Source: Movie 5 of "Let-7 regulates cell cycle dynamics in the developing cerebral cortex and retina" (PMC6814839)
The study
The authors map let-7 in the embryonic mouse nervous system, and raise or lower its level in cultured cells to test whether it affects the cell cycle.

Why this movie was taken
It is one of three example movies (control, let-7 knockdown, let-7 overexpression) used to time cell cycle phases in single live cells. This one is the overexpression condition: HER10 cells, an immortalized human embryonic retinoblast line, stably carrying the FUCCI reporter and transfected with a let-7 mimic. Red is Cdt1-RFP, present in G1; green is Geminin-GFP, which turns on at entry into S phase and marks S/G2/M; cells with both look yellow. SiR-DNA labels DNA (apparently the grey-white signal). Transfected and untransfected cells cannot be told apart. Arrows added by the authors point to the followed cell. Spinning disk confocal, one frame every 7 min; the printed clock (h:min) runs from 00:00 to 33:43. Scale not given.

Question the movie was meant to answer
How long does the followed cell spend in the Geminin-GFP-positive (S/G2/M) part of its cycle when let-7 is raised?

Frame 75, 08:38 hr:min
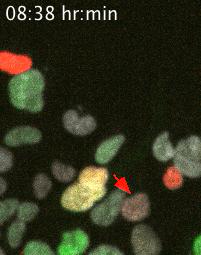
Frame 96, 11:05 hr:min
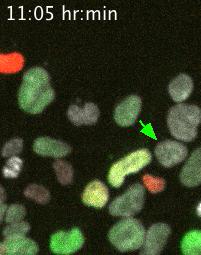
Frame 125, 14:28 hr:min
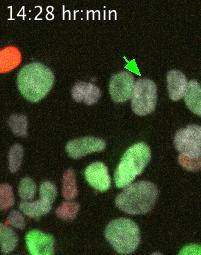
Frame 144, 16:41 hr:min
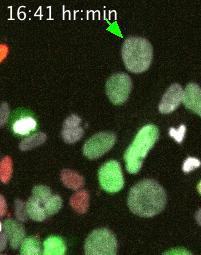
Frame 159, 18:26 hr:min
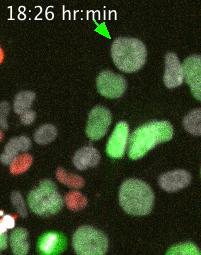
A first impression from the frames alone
Daughters born in view appear to spend 20 h or more in G1, and the sisters diverge. Seen: after 05:08 two neighbouring small nuclei slowly gain Cdt1-RFP, stay strongly positive together past about 22:00, then move apart. One becomes mixed from about 24:00-27:00 and mainly mixed-to-Geminin by 33:01-33:43; the other is still mostly Cdt1-positive, only beginning to mix. Linkage between sampled frames is probable, not certain. Inference: G1 here may last 20 h or more, as long as the S/G2/M phase the movie was made to time, and the sisters enter S several hours apart. Raised let-7 is expected from other work to restrain G1 exit through cyclin and CDK targets, so the larger effect could lie outside the measured interval; serum, density or clone properties are alternatives.

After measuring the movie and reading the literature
Sisters look red 20 hours; G1 seems shorter
Two sister cells born in view stay reddish for over 20 hours, but in both of them the S-phase marker starts rising about 13 to 19 hours after birth, within the range the paper plots, and an unequal pair of sisters is also seen in the control movie.

What is untested comes first. These movies have no direct S-phase mark, transfected cells cannot be identified, and the control and knockdown movies (20.5 and 15.2 h) are too short to show a birth-to-S time above 20 h.

One cell divides at 05:08 and both daughters can be followed to the end. They are colourless at first, gain Cdt1-RFP from about 08:00, become bright red, then turn orange to olive at different speeds. The first reader's lineage and colour course are right.

The reading as a G1 of 20 h or more is not supported by the rule the study uses. It ends G1 when red gives way to green; the paper ends it when Geminin becomes detectable. With the grey DNA signal removed, Geminin is flat until about 18:00-18:40 and then rises in 2 of 2 daughters while Cdt1 is near its peak. That is 13-19 h after birth depending on threshold, or 10-16 h counted from Cdt1 appearance. The paper's mimic mean is 12.4 h, with single cells near 24.5 h. Two other red nuclei lacking green show that this is not leak.

Some results cut against me. A, B and an unrelated neighbour all begin to turn green within about an hour of each other. The mixed phase is very long: at least 14 and 13 h in the sisters and about 10.5 h in the neighbour, against 6-7 h in the one control cell measured. The paper's EdU work puts S phase at only 4-6 h, so Geminin may start before S entry and true G1 may be longer than this reporter says. I give that about 18%.

The sisters do diverge. Their first Geminin rise is nearly together, but A then leads by 2-3 h at low levels and 4-5 h at higher ones. Most of the gap opens while they are crowded beside a Geminin-positive mitotic cell. Slopes match after they separate, yet the level offset stays. In the control movie, 1 of 1 measured pair also diverges, by at least 3.4 h, so the gap is not special to the mimic. Partial sister correlation of G1 length is known (R=0.53).

The idea that the main let-7 effect was missed in G1 is contradicted by the paper's own 30-34 cells per condition, although those values rest on the same Geminin rule. EdU or PCNA in all three conditions would decide it.

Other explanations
1. True G1 of 20 h or more, with Geminin rising before S entry. For: Cdt1 half-falls only 26-27 h after birth; Fig. 8D's short S phase; OE lowers the S-phase fraction (Fig. 7E,G). Against: yellow FUCCI cells are early S by EdU in another human line; the paper counts detectable Geminin as S/G2/M. About 18%; not excluded.
2. let-7 restrains G1 exit and causes the sister gap in this pair. For: cyclin D and CDK4/6 are cited as let-7 targets; 11% cell-cycle exit with OE. Against: G1 did not change significantly, 12.4 vs 10.9 h, n=34 and 30; 1 of 1 control pair diverges too. About 5%.
3. Sister gap is a crowding or brightness artefact. For: the gap widens mostly at frames 176-203, beside a Geminin-positive mitotic cell; the breaks of A and B overlap; slopes match when apart. Against: the level offset persists after they separate (22.7 vs 12.2, then 38.4 vs 21.7). About 15% for most of the gap.
4. Mis-tracking: about 3%.

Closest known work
PMC6814839 (source; passages and Figs 7-9 opened): same cells and reporter, G1 per cell with a long tail; sisters not paired.
PMC5364389 (passages opened), nearest for sisters: RPE1 sister G1 lengths correlate only partly (R=0.53), and 21% of G1 cells exceed 10 h with high p21; different cells, PCNA reporter, no let-7.
PMC4178124 (passages opened): yellow FUCCI cells are early S by EdU, with a lag before the Cdt1 probe is gone; no phase of over 10 h timed.
PMC11219882 (passages opened): PIP-FUCCI, whose G1 probe falls within 30 min of S start; a different design.
Left as new: only the timing of this one pair and its long overlap phase, without a cause.

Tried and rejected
Automatic watershed merged touching nuclei; replaced by hand anchors and a small disc. My first idea that the sisters differ in Geminin slope fails: once apart the slopes match and at 27:32-33:43 B rises faster (0.48 vs 1.90 per h); what persists is a level offset and lag. Leak, background shift and repeated frames tested and not found. T enters from the left and is not a daughter. A control nucleus (C1), Cdt1+ at 01:03 and gaining Geminin about 13-14 h, is disturbed by an arrow near frame 50, so not used as proof. Searches on let-7 and G1 gave mostly unrelated papers.

